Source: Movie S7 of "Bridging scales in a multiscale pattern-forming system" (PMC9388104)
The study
The authors combine simulations with a cell-free reconstitution of the E. coli Min system (MinD, MinE and ATP on a supported lipid bilayer) to ask how a chamber whose height varies along its length affects protein patterns on the membrane.

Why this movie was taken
It is the shallow height-gradient case, paired with a steep-gradient movie. Wedge chambers are typically 8-14 mm long and about 2 to 50 µm high; bilayer covers both the bottom and top glass. About 1 µM each of MinD and MinE was injected, a fraction labelled (MinD-Cy3, MinE-Cy5). The view is one long greyscale strip along the wedge, stitched from adjacent fields, so brightness can jump at tile edges. Brighter should mean more labelled Min protein; which of the two is shown is not stated, nor which end is taller. Spinning-disk microscope, 20x. The clock runs 00:00 to 01:06 over 67 frames, probably h:min (one frame per minute). The last frame is blank. Scale bar 500 µm.

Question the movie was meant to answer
What patterns does Min protein fluorescence form along a wedge with a shallow height gradient, where, and do they change over time?

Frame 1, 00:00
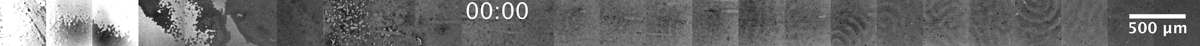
The Min system is a reaction-diffusion oscillator that, in living E. coli, keeps division at mid-cell. MinD binds ATP, dimerises and inserts into the membrane, where it recruits more MinD and also MinE. MinE then triggers MinD's ATPase, releasing both proteins, and MinD must exchange ADP for ATP in solution before it can rebind. Here purified proteins do this between two bilayer-coated glass surfaces. Chamber height sets how much soluble protein each patch of membrane can draw on, and how readily the two membranes communicate by diffusion through the solution. The gently sloping wedge therefore asks which pattern each local height selects.

Only one end of the roughly 10 mm strip is clearly organised as recording starts. Toward the end opposite the scale bar (the domain-bearing end), bright and dark domains meet at ragged, finger-like borders tens of micrometres across, with a speckled patch further in, as expected if MinD is binding cooperatively from many local seeds. Bilayer defects or incomplete filling could look similar; whether they change will help decide. The middle is almost even. Toward the scale-bar end, faint curved bands about 80–95 µm apart resemble waves, but they are probably a fixed imprint of background correction and not membrane-bound protein. Brightness alone does not reveal which end is taller.

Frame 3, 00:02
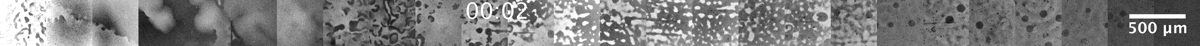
The Min proteins are now organising across the whole wedge. Within a minute, membrane near the domain-bearing end breaks into bright and dark patches, while small bright spots appear toward the scale-bar end. A minute later, bright islands crowd the middle, and the scale-bar end carries a fairly even field with dark discs.

Several of the largest bright spots toward the scale-bar end reappear as dark discs in the same places, while most small spots leave none. This fits MinD binding cooperatively from local starting points, followed by MinE-driven release: sites that loaded first probably shed first, while their surroundings filled. The middle, still carrying islands, would then be at an earlier stage of the same sequence.

The faint curved bands stay fixed while discs appear over them, so they are not evidence of travelling waves. The ragged borders, by contrast, shift and reverse contrast in places, so they are mostly dynamic protein patterns, making fixed bilayer defects unlikely. Since the pattern is still settling, probably after injection, height selection cannot yet be judged.

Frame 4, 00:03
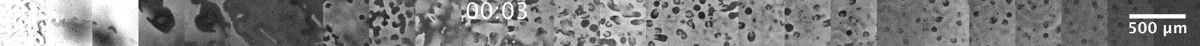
The Min proteins in the middle of the wedge have gone from scattered bright islands to a largely continuous protein-rich field punctured by dark discs, the state the scale-bar end reached about a minute earlier. In the part of the middle nearer the domain-bearing end, membrane that was brightest is now preferentially dark, so there too the first sites to load are probably the first to shed. The middle therefore seems to follow the same attachment-then-release sequence with a delay, probably because the local cycles are not in phase.

Near the domain-bearing end, two broad bright clouds have turned into sharp-edged dark patches with much the same outlines, and one has a lighter centre. MinE-driven release therefore probably empties whole areas that loaded together, with MinD beginning to rebind inside. The neighbouring clouds further in have also dimmed. With one frame per minute, I cannot follow a single patch through that sequence.

Closer to the end itself, the ragged protein-poor border has been replaced by a few isolated dark crescents, and membrane beside it has brightened, consistent with proteins reoccupying depleted membrane. No stable height-dependent pattern is evident yet.

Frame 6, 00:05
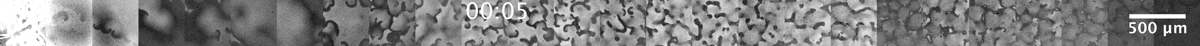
The Min proteins are turning isolated release spots into fronts that appear to travel. In the part of the middle nearer the domain-bearing end, the dark discs give way by 00:04 to curved, protein-poor arcs; elsewhere in the middle the discs last a minute longer. By 00:05 the arcs form a broken network around bright patches. Many are sharp on the outer side and fade inward. This suggests that MinE-driven release advances outward while MinD rebinds more slowly behind it, strengthening the earlier reading of light-centred patches. Hooked free ends could seed spirals, though I see no full rotation.

The scale-bar end still has discs at 00:04, mostly where they were at 00:03, and becomes a finer mesh a minute later, probably as expanding, refilling patches meet. Since part of the middle formed arcs first, it is not simply repeating that end's sequence after a fixed delay, as I suggested.

Near the domain-bearing end, protein reoccupies much of the large depleted area as broad, soft clouds with nearly the outlines they had at 00:02, a first hint that these areas load and empty in a cycle. Pattern scale thus differs along the wedge, perhaps with height, but the pattern is still changing.

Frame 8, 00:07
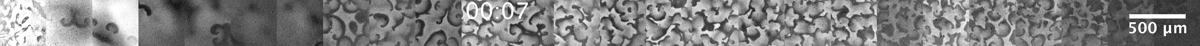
The Min proteins now run as two kinds of cycle side by side. In the broad, cloud-forming stretch near the domain-bearing end, protein leaves most of the membrane by 00:06, stranding sharply bounded protein-rich islands, then refills it as a soft, nearly even field by 00:07. Large areas therefore release and rebind almost together, probably as a local oscillation or fast phase wave. Some of the depleted patches at 00:06 take nearly the shapes seen at 00:03, which supports the cycle hinted at by the returning clouds. In uniform chambers, large areas oscillating together are typical of intermediate heights, around 15 µm (PMC8175580).

In the middle, release stays local: the protein-poor arcs lengthen, crowd together and curl, and by 00:07 they also occupy membrane bordering the clouds. Paired hooks near the domain-bearing end resemble counter-rotating spiral tips, though one-minute sampling cannot show rotation. Toward the scale-bar end, refilling patches squeeze bright protein into star-shaped remnants, as expected where release fronts collide. The contrast in synchrony may reflect height, but the pattern is still developing.

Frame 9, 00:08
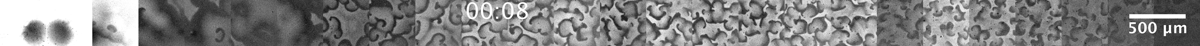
The Min proteins at the domain-bearing end cannot be followed this minute. The signal saturates over two adjoining fields and stops at a tile edge, with two similar soft, round dark patches roughly 200 µm across. This is probably glare over an intact pattern, not MinD loading across the membrane or MinE-driven release from two points; similar glare covered this end at 00:01. Just beyond the tile edge a small protein-poor curl survives, so the paired hooks next door may well persist unseen.

In the neighbouring cloud stretch, the even field of 00:07 breaks into broad depleted areas and ragged brighter patches. This renewed release supports recurring cycles, but one-minute sampling cannot give their period directly. The middle keeps its curled arcs, while more arcs replace star-shaped remnants toward the scale-bar end, so travelling release fronts seem to be taking over most of the wedge.

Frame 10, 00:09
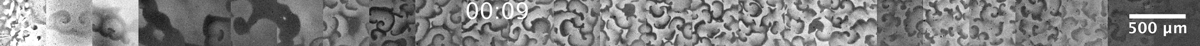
The Min proteins at the domain-bearing end show their pattern again as the glare lifts. Two faint, curled protein-poor rims lie where the paired hooks were at 00:07, which makes a lasting pair of spiral tips more likely. Small dark spots and short dark bands dot the outermost stretch, a finer texture than elsewhere. Next door, an oval depleted patch becomes a crescent beside a broader dark band, consistent with MinD rebinding on one side while release continues on the other.

In the cloud stretch, depleted membrane now forms large, smooth, sharply bounded domains, including a broad C-shaped one, so release there now has a distinct front. The middle and scale-bar end keep their dense, curled arcs in rearranged positions. Local waves thus persist there, while large areas near the opposite end still release together.

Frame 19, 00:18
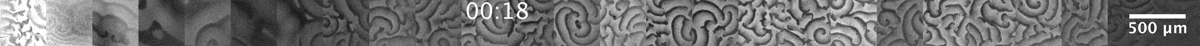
The Min proteins are moving from broken release fronts to sustained spiral waves. In the middle and toward the scale-bar end, protein-poor arcs lengthen, align into nested bands and coil around centres that stay in place from about 00:12, probably because colliding fronts annihilate and surviving cores pace their neighbours. From frame to frame the arms creep toward their cores by about 5–10 µm, although their sharp, releasing edges face outward. In a companion wedge movie sampled every 30 s, bands advance toward the sharp edge. The inward creep is therefore probably stroboscopic: a wave train moving outward with a period slightly over a minute, near 1.1 min, or a fraction of it.

Near the domain-bearing end, the paired curls recur in the same place for several minutes.

In the cloud stretch, synchronous release continues with a different beat. Beside the domain-bearing end, depleted domains return at 00:09, 00:12, 00:15 and 00:18 around nearly the same protein-rich island. Further in, a C-shaped domain returns after five minutes, at 00:09 and 00:14, and a ring around an island at 00:11 and 00:16. Read like the spirals, both beats imply cycles of about 1.6 min, longer than mid-wedge. Domains beside the domain-bearing end shrink as curved bands appear alongside. The outermost membrane keeps a finer, wormlike texture.

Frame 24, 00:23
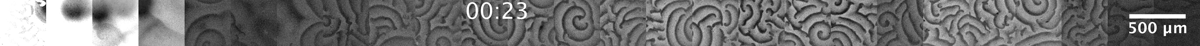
The Min proteins keep consolidating into spirals through the middle, where cores stay put and their arms lengthen into more regular nested bands. The inward creep of the arms slows in most of the middle to about 3–6 µm per frame, so the period is probably moving closer to one minute, or to the same simple fraction of it. Toward the scale-bar end, short colliding arcs remain more disordered.

In the cloud stretch, depleted shapes still recur. Beside the domain-bearing end, 00:18 resembles 00:21 and 00:19 resembles 00:22, with the sharp domains shrinking. Further in, the five-minute repeat holds: the broad, branched domain of 00:14 is back at 00:19, and the small dark spots of 00:17 return at 00:22. Near-synchronous release therefore continues there, while wave trains grow in from its sides and probably capture membrane that once released protein almost together.

At 00:23 the domain-bearing end brightens abruptly, but only up to a tile edge, as at 00:08, so exposure or focus is likelier than MinD loading; a familiar domain border survives beneath.

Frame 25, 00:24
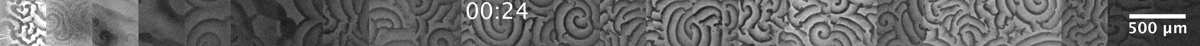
The Min proteins at the domain-bearing end show wave structure again as the glare of 00:23 vanishes. The outermost membrane carries short, winding protein-rich bands, finer than the spirals elsewhere, and its neighbour has faint nested arcs where one soft, round dark patch sat a minute ago. Those arcs would hardly be built from an empty patch in a minute, so the waves were probably there and hidden. Small, sharper-edged dark discs now visible further in are better candidates for local depletion.

In the cloud stretch, a sharp, branched depleted domain returns across two fields, resembling the one at 00:19, five frames earlier. It is smaller, because nested bands now occupy membrane on both sides. MinE-driven release there is thus still nearly synchronous in the remaining core of the stretch, while waves take over from its edges. The middle's spirals look nearly unchanged, so their cores remain stable; the sampling still hides their true rotation.

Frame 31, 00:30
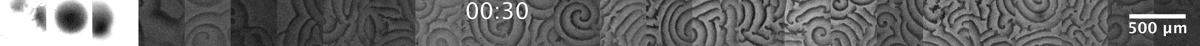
The Min proteins have settled into locally paced cycles along much of the wedge. Spiral cores in the middle stay put and their arms still creep a few micrometres inward each frame, the stroboscopic sign of a period just over a minute or a fraction of it. Surviving cores probably entrain their neighbours. A coil also persists among shorter arcs toward the scale-bar end.

Near the domain-bearing end, depleted membrane still follows a three-frame sequence. Two dark patches at 00:24 return at 00:27, a small dark core at 00:25 returns at 00:28, and a broader, scalloped domain at 00:26 returns at 00:29. Rhythmic release and rebinding therefore continue here, with a three-minute period or a fraction such as 1.5 minutes; the shorter value fits the beat of the neighbouring waves better. In the cloud stretch, a sharp depleted remnant is still present at 00:29, but smaller than at 00:24, and scalloped bands replace it by 00:30 beside a persistent spiral, supporting wave takeover.

Round dark spots now appear with tile-bounded glare in several regions, sometimes over intact waves, so they are almost certainly imaging effects.

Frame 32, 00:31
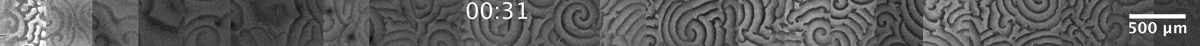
The Min proteins near the domain-bearing end are running as locally centred waves, visible again as the glare of 00:30 lifts. One protein-poor arc curves around a small depleted core, while a fainter one bends over a separate hooked band. The two arcs join in a cusp, as expected where wavefronts from neighbouring sources meet: MinD on both sides has just been released and cannot rebind at once, so neither front should cross the other. The hook may be a spiral tip, but its rotation is not resolved.

The outermost membrane again carries short, winding protein-rich bands. Such extensive structure is unlikely to have formed within a minute, so it supports the imaging explanation for the round dark patches.

In the middle and toward the scale-bar end, spiral cores and coils stay in place with little change in their arms. Nested waves now occupy most of the wedge, with finer bands persisting at the outermost domain-bearing end.

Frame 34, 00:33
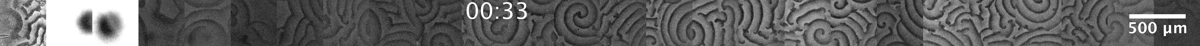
The Min proteins near the domain-bearing end are still releasing and rebinding rhythmically, so the arcs I described at 00:31 look like one phase of a local cycle. By 00:32, membrane between the bounding arc and the small depleted core has darkened into a broader domain with a scalloped edge, while the core itself shrinks. MinE-driven release probably now dominates across the domain as MinD rebinds at the core's rim. A small core followed by a broad scalloped domain matches 00:25–00:26 and 00:28–00:29, supporting a three-minute period or a fraction of it. The hooked band shrinks to a small dark patch, which weakens my spiral-tip reading. Glare at 00:33, with round dark spots cut off at a tile edge, hides the next phase.

In the middle and toward the scale-bar end, spirals and coils barely change. Their cores are therefore durable, but their rotation is still hidden by the sampling. The outermost membrane keeps its short, winding bands, so pattern type still varies along the wedge.

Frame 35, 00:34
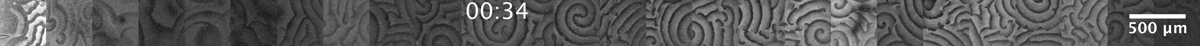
The Min proteins near the domain-bearing end are back at the phase of their cycle noted at 00:31. As the glare lifts, a protein-poor arc again bends around a small depleted core, with a separate hooked band beside it, now an open, depleted C. This extends the three-frame recurrence to the arc and hook, so MinE-driven release and MinD rebinding probably repeat here with a three-minute period or a fraction of it. The hook's return means its shrinkage at 00:32 was not a loss, so I discounted a spiral tip too readily. A turning tip or a locally pulsing patch could both produce this sequence.

In the cloud stretch, the long-lived spiral is losing its core. A soft depleted patch, small at 00:32, now fills much of the central turn while the outer arcs persist. Membrane at the core is probably beginning to release as a patch instead of along a turning front, so wave takeover here is not secure.

The large round dark spots are gone, and a weaker glare covers one field toward the scale-bar end, again marking these as imaging effects. The middle's spirals, the scale-bar end's coils and the outermost winding bands barely change, so the division of pattern types along the wedge holds.

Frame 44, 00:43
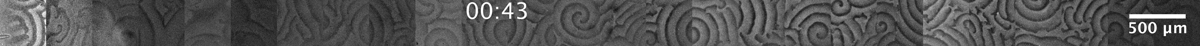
The Min proteins near the domain-bearing end are losing their depleted domains to waves in one place and regaining them in another. At 00:37 an arc still bends over a small dark core, as at 00:34, but by 00:40 and 00:43 only a faint, soft patch remains. Slightly further in, V-shaped protein-poor fronts appear at 00:37, 00:40 and 00:43. A V is expected where two release fronts meet.

In the cloud stretch the opposite happens. The long-lived spiral is gone by 00:35, and broad domes and round patches of release take its membrane until about 00:41; by 00:43 only a soft dark band and curved fronts remain. Losing its core thus returned this membrane to near-synchronous pulsing for several minutes. In uniform chambers of intermediate height both patterns can exist under the same conditions (PMC8175580), which would allow such a switch.

The outermost membrane also changes: its short, winding bands join into smooth, nested U-shaped bands by about 00:40 and stay so. The winding texture was therefore partly a slow-settling state, not a fixed result of height as my 00:34 note implied. The middle's spiral cores stay in place and their arms still creep inward. Toward the scale-bar end the creep turns outward, so the period there has probably dropped just below a minute, or below a simple fraction of it.

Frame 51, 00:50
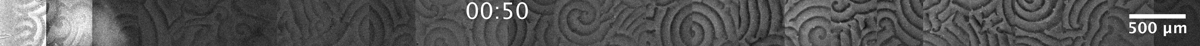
The Min proteins now hold a nearly settled wave pattern along most of the wedge, and rearrangement is clearest in two places. Beside the outermost nested bands, a narrow, hooked protein-poor front at 00:43 shortens, and a broader, soft-edged depleted patch occupies its core at 00:46 and again at 00:49. The surrounding arcs persist, so the core probably still sends out release fronts even though its tip is unstable. The patch's return could mean repeated MinE-driven release and MinD rebinding, or a wandering spiral tip; two appearances cannot distinguish them. Rising haze here blurs the later phases, so the brightening is not good evidence of MinD loading.

In the cloud stretch, small hooks and curls appear from 00:44 where broad patches had pulsed, so new wave sources are probably forming there. V-shaped fronts beside it remain recognisable at 00:46 and 00:49, consistent with the three-frame recurrence and a stable meeting line between waves.

The outermost U-shaped bands, the middle's spirals and the scale-bar end's coils barely change. That durability suggests surviving cores now pace most of the membrane, although the sampling still hides their true rotation.

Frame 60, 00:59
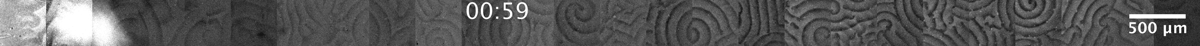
The Min proteins keep the spiral-wave state through this interval. In the middle and toward the scale-bar end, the main cores hold position, while short, broken fronts persist between them, as expected where waves from different cores meet. Beside one core the fronts break into finer fragments, so order is not still increasing everywhere. Arms in much of the middle creep slightly inward each frame, while those toward the scale-bar end creep outward by about 3–7 µm. Since waves probably travel outward in both, the period is likely just above a minute in the first and just below it in the second, or the same simple fraction of these.

The core beside the outermost bands remains unsteady. At 00:50, 00:52 and 00:53 a soft depleted area lies on different sides of it while the outer arcs persist. This slightly favours a turning or wandering spiral tip over a patch pulsing in place, but saturation from 00:54 hides the outcome. Because this haze crosses a tile edge and persists, unlike the earlier one-minute glare, it is probably out-of-focus fluorescence from something in or near the chamber, and does not show MinD loading.

The outermost U-shaped bands lose their regular nesting, becoming shorter, lobed and fainter by 00:59. I was therefore too quick at 00:50 to call them durable, although the haze may weaken their contrast.

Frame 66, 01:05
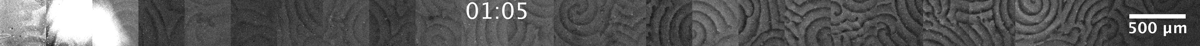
The Min proteins end this interval in a sustained spiral-wave state. The large mid-wedge spiral keeps its core, and its arms shift only slightly from frame to frame. Its outer arm keeps ending in a small, ragged tip where it nears a neighbouring wave, as expected if MinD just released by one front cannot yet rebind to carry the other. Between cores, short, broken fronts persist. Bright haze covers the spiral only at 01:00 and its arms remain traceable through it, so this is not a burst of MinD loading.

Nearly the same phase each minute still fits a period close to one minute or a simple fraction of it. Truly slow rotation is unlikely, because arms near the scale-bar end drift outward while many mid-wedge arms have drifted inward, against the way their sharp release edges face.

Just inward of the saturated area, a small core shows a soft depleted patch at 01:00 and, less clearly, at 01:03, and a hooked front at 01:01 and 01:04. This tentatively extends the three-frame recurrence, so local cycling there may not have stopped. The outermost lobed bands fade under rising haze, leaving their fate unclear.

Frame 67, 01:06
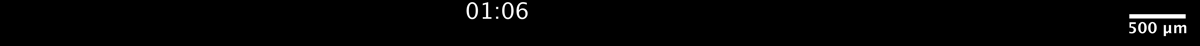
The Min proteins cannot be followed past 01:05. The final frame is blank along the whole strip, including bare background, so it is a missing image and not MinE-driven release or ATP running out.

The last readable state is therefore 01:05: spirals with nested arms in the middle, shorter, broken fronts between cores toward the scale-bar end, and haze hiding most of the domain-bearing end. Over about an hour, scattered release spots and near-synchronous cycling gave way to waves paced by long-lived cores, probably because colliding fronts annihilate and surviving cores entrain their neighbours.

Height may explain why the cloud stretch first cycled almost together, but much of that contrast faded as waves spread, so part of it was slow settling. The order along the wedge (fine winding bands, near-synchronous areas, spirals) resembles the order reported with rising height in uniform chambers: chaotic patterns at 2–6 µm, near-synchronous oscillation near 15 µm, spiral and travelling waves in taller ones (PMC8175580). The scale-bar end is therefore probably the taller, but nothing in this movie measures height.

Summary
MinD–ATP binds the membrane cooperatively and recruits MinE, which triggers ATP hydrolysis and release. MinD must then recharge in solution before it can rebind. At 00:00 only the domain-bearing end was clearly organised; faint bands toward the scale-bar end are probably a fixed background imprint. By 00:02–00:03 bright islands and dark release discs covered most of the wedge, and the largest early spots became discs in place. By 00:05–00:07 the discs had become protein-poor arcs in the middle, while the cloud stretch near the domain-bearing end emptied and refilled large areas almost together. From about 00:12 the arcs lengthened and coiled around fixed cores. Wave bands then grew into the cloud stretch, which lost one spiral and pulsed broadly again from about 00:35 to 00:41 before new curls formed. Spirals and wave bands covered most of the wedge by 00:50 and lasted to 01:05 in the middle and toward the scale-bar end, probably because colliding fronts annihilate and surviving cores pace their neighbours. Haze hid much of the domain-bearing end from 00:54, and 01:06 is blank.

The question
Partly answered. The Min proteins form spirals with nested arms in the middle (00:24, 00:43), coils and shorter, broken fronts toward the scale-bar end, and winding bands at the outermost domain-bearing end that join into U-shapes by about 00:40. Broad, near-synchronous release marks the cloud stretch early (00:06–00:24) and then mostly yields to waves. Patterns therefore change strongly for roughly 20 minutes and more slowly afterwards. The order along the wedge resembles the order with rising height in uniform chambers (PMC8175580), so the scale-bar end is probably taller, but the movie does not measure height, early differences partly faded, and glare (00:08, 00:23, 00:30) and late haze obscure one end. One-minute sampling hides true rotation; outward travel is inferred from the sharp outer edges of the bands.

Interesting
First, the local rhythm differs along the wedge. Depleted shapes recur every three frames beside the domain-bearing end and every five (two beats) further into the cloud stretch, while mid-wedge arms creep a few micrometres inward per frame, against their sharp release edges. Toward the scale-bar end this creep slows and reverses after about 00:30. Stroboscopic sampling explains this: periods near 1.0–1.1 min in the middle and scale-bar end, about 1.6 min in the early cloud stretch, or fractions of these. I am confident of the recurrences and creep, less so of the absolute periods. Imaging every 5 seconds with measured heights would test this.

Second, waves replace near-synchronous cycling in the cloud stretch (00:09–00:30), yet one spiral there dissolved into broad pulsing (00:32–00:41). Waves may invade from neighbouring sources, protein levels may equilibrate after injection, or both patterns may be possible at this height. My confidence is good for the change and low for its cause. Blocking the wedge beside this stretch, or starting from premixed, equilibrated protein, could separate these.

Third, mid-wedge spiral cores stay in place for tens of minutes, whereas the core beside the outermost bands shifts (00:46–00:53) and a cloud-stretch core is lost. Cores may be self-sustaining or pinned by membrane defects. I am confident of the persistence but unsure of pinning. Bilayer imaging, and washing out then re-injecting protein, would show whether cores return to the same sites.

